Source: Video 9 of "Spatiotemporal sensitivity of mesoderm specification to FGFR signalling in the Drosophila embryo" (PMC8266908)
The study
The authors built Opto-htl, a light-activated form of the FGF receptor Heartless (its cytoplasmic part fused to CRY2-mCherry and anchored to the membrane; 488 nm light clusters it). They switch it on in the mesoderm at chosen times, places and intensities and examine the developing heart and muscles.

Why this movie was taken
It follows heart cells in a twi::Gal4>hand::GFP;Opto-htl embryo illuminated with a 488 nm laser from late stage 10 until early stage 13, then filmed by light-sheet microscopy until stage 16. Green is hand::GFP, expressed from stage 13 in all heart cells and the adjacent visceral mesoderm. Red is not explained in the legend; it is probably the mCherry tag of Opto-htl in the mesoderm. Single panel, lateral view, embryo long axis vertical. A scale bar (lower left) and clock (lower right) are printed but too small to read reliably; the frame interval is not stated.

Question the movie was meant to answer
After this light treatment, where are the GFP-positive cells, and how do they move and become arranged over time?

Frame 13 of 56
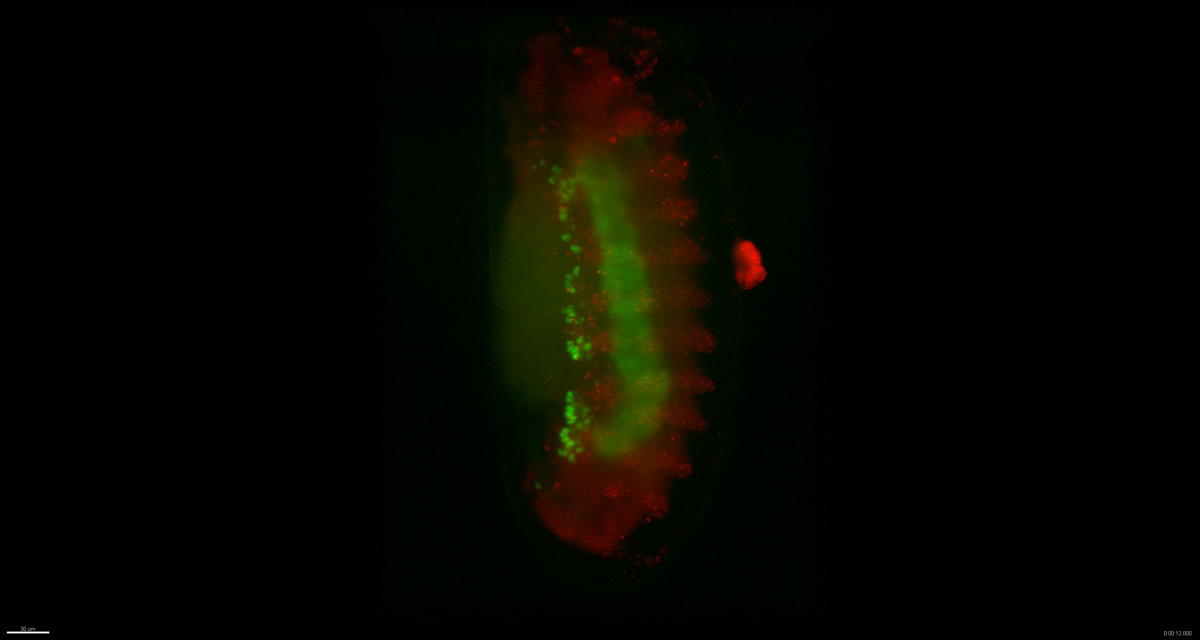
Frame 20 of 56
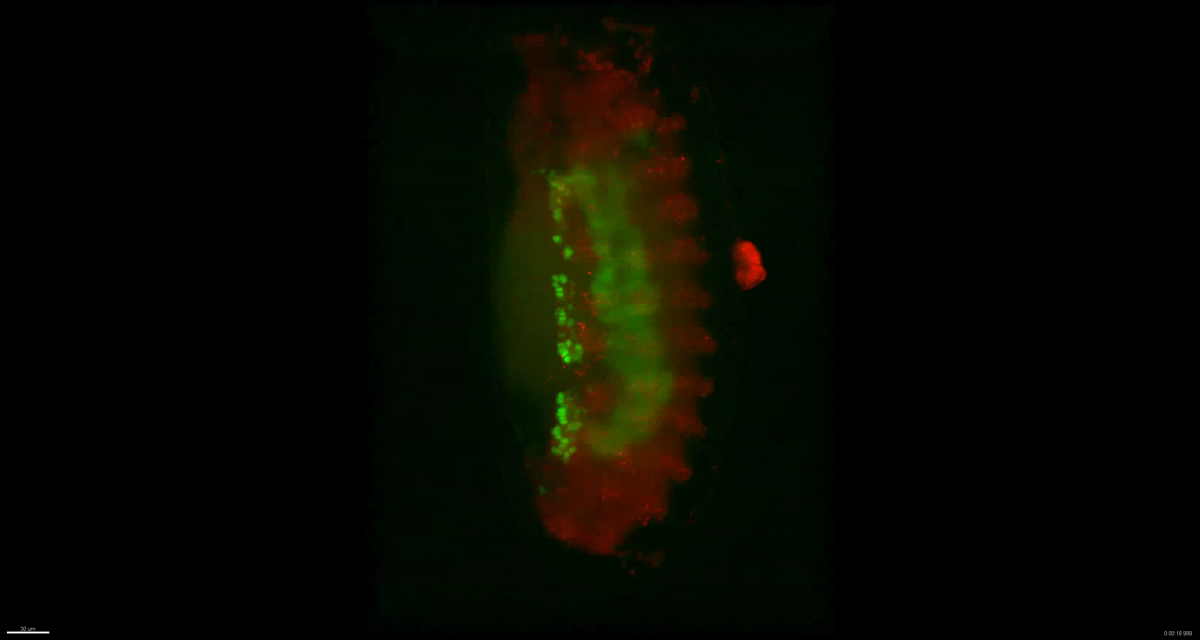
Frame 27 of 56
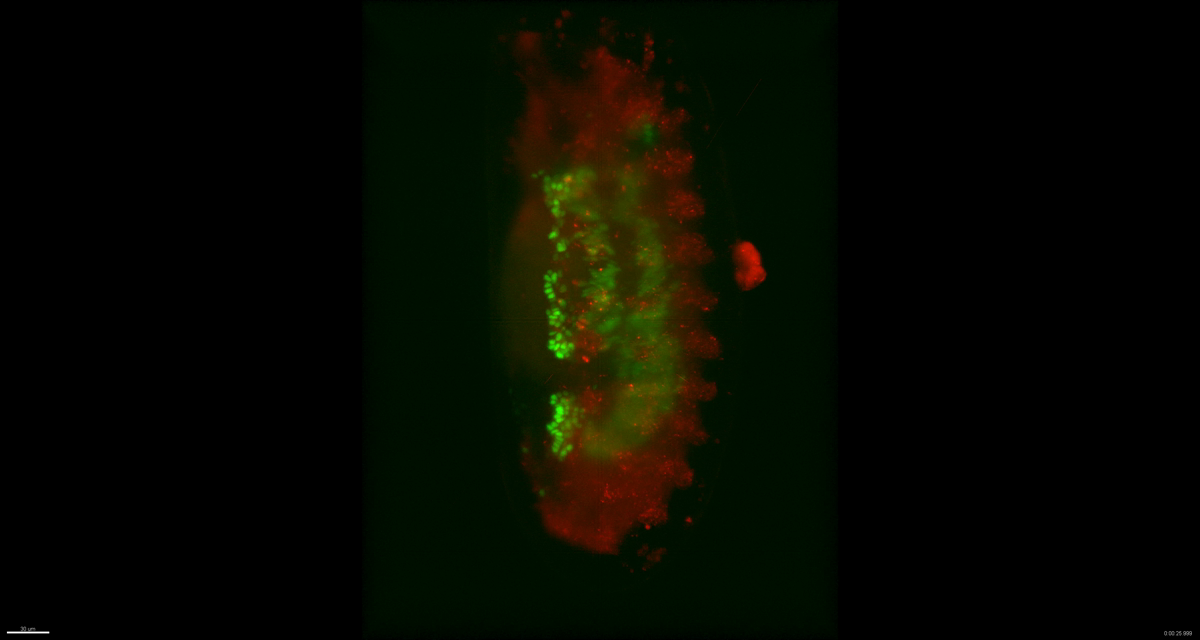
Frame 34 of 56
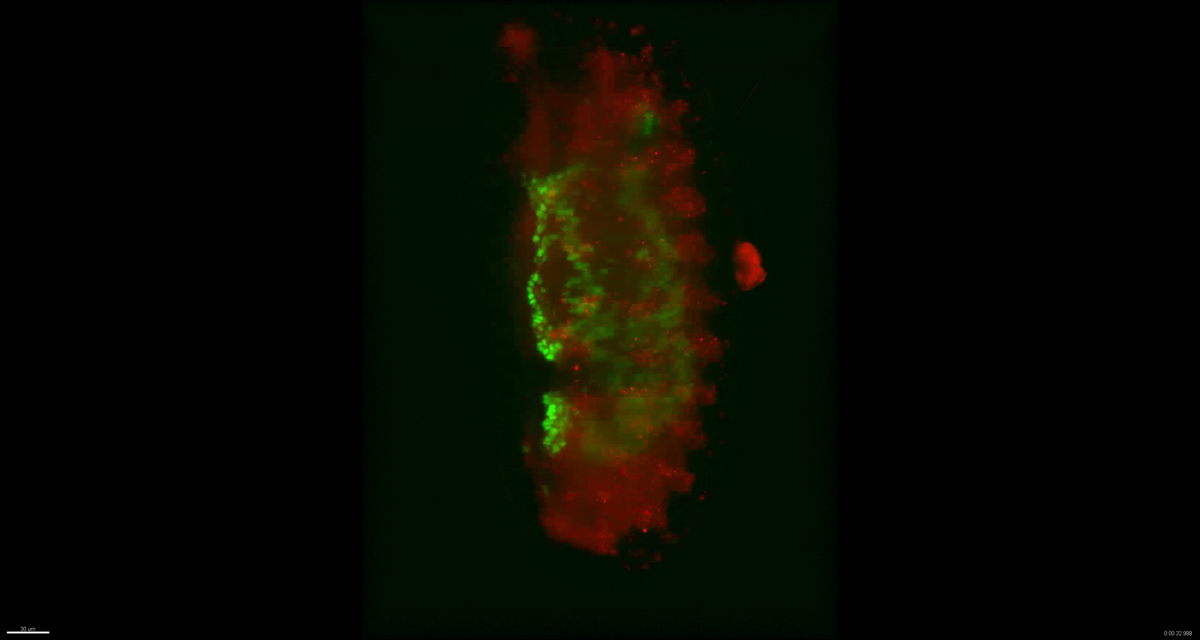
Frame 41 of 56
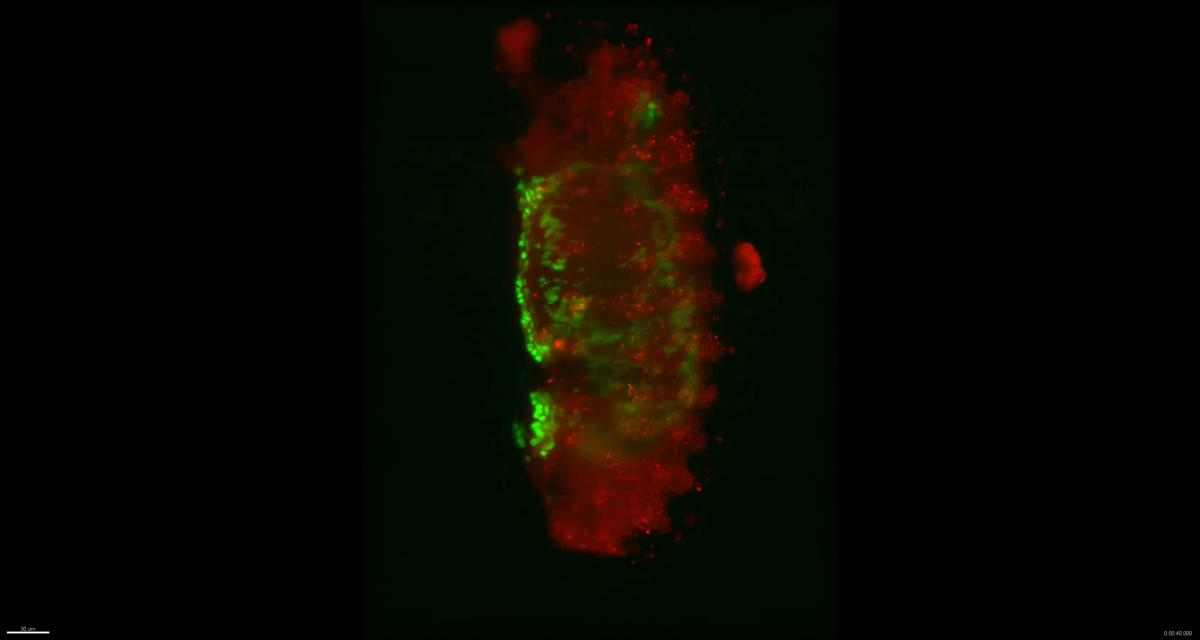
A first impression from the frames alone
A mesoderm-poor dark patch lies beside the missing heart cells, suggesting a wider dorsal mesoderm defect. The frames show the tissue beside the break as weak in probable mCherry signal, mildly around frame 13 and clearly from about frame 40, while the mesoderm in front of and behind it is brighter. Dorsal muscles and heart cells both come from dorsal mesoderm (established knowledge). My inference is that dorsal muscle of the same hemisegment may also be missing or displaced, which would put the fault in dorsal mesoderm allocation or spreading rather than in heart-cell alignment. A light-sheet shadow, or a deeper surface at this level, could also darken a band. The earlier notes report a smaller dark patch on the unbroken flank, so confidence is low.

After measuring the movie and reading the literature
Dark patch beside heart gap is mostly two-sided
In one fly embryo the dark patch beside a broken heart row is real, but from mid-movie the unbroken flank has a similar patch at the same level, so the patch alone does not show that body-wall muscle is missing with the heart cells.

What could not be tested comes first. There is one embryo with one break, no muscle stain, no z-slices, and no light-sheet view of a dark-kept embryo. Whether dorsal muscle is missing cannot be read from this movie.

The dark patch itself is real. It lies just ventral of the heart gap, faint at frame 13 and clear from about frame 26 to the end. A light-sheet shadow is unlikely: at frame 26 ventral tissue at that level is not dimmed, the background haze has no dip, and the patch moves with the tissue while a fixed bead stays put. At frames 34-48 ventral red is somewhat lower there, which a segmental groove would also give.

The first reader took the patch as a sign that dorsal mesoderm as a whole fails where the heart fails. The opposite flank is the main check. There, under a continuous heart row, a dark patch develops at the same level, and the dorsal view shows patches on both sides. Late in the movies the two flanks are about equally dark 30-60 px from the heart (0.38-0.50 broken, 0.43-0.55 unbroken), and the broken-side excess is concentrated within about 30 px of the heart line, largely where the other flank has heart cells. That much mainly restates the heart break, which the paper reports for Movies S6A and C.

Some measurements go the other way. Early on, 30-50 px from the heart, the broken flank is already dark (0.69-0.74) while the unbroken flank is not (0.99) at roughly comparable frames. The patch is also the deepest interval on its flank at nearly every distance, whereas the unbroken flank has others as dark. Stage matching is poor, so this may be timing, but it keeps a local mesoderm loss possible, at about one in four. Clumps bracket the patch on the broken flank at frames 13-28, yet pairing clumps to ribs is not clean enough to say that none is missing.

My preferred reading, at about 60%, is a mainly two-sided red-poor space at one intersegmental level that joins the heart gap on the broken side. Its link to the midgut chamber edge is inference.

The paper already reports dorsal muscle loss as an embryo-wide effect, with no DA1 muscles in ten of ten illuminated embryos counted, and Fig 5 shows disrupted hearts in GFP only. Whole missing heart hemisegments are known from Forkhead mutants that interact with heartless. The remaining question, whether a break coincides with local muscle loss, needs a muscle stain. Interest is low.

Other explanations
1. Local loss of dorsal mesoderm beyond heart cells on the broken flank: about 25%. For: early broken-side specificity at 30-50 px (0.69-0.74 against 0.99), the patch is that flank's deepest interval, and late excess at 10-20 px. Against: late equality 30-60 px out under an intact heart row; separate clumps bracketing the patch at frames 13-28.
2. Two-sided treatment effect on dorsal mesoderm, earlier or stronger on the broken side: about 12%. The paper's embryo-wide muscle loss makes it plausible. Not testable here.
3. Light-sheet shadow: about 3%. Against: at frame 26 ventral red at this level is not dimmed (52.7 against 53.0 and 52.6), background haze has no dip, the trough moves up to 19 px while the bead moves under 5. Partly for: at frames 34-48 ventral red is lower at this level (53-55 against 60-74) and green is somewhat lower; an intersegmental groove there explains it equally.
4. GFP bleed-through: minor; fine red/green correlation 0.20 and 0.07.

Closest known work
Nearest: PMC8266908 (source, opened). Same embryo; reports discontinuous heart and embryo-wide dorsal muscle loss; does not mention the patch.
PMC4725337 (opened, passages): jumu/CHES-1-like double mutants, interacting with htl and fz, lose all cardial cells in random hemisegments, with pericardial cells absent too (16.25% of embryos). Same kind of gap, but loss of function, and nothing on dorsal muscle in the passages read.
PMC11977022 (opened, passages): midgut constrictions; background only.
PMC3781054 (not opened): listing only.
Left as new: only the unproven possibility that other dorsal mesoderm is missing at a heart break.

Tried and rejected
My first draft said every ventral rib has a dorsal clump and that no metamere is missing; withdrawn, because rib 213 lacks a peak in the nearest strip, pairing on the unbroken flank is ambiguous, and clumps merge later. Yolk signal as a stage clock failed. S7 hole measure was uninformative. Early S6b trough finding at 12-40 px caught a different trough near y 419-426. Dark-area values jump between frames. Four literature searches found no paper on such a patch.

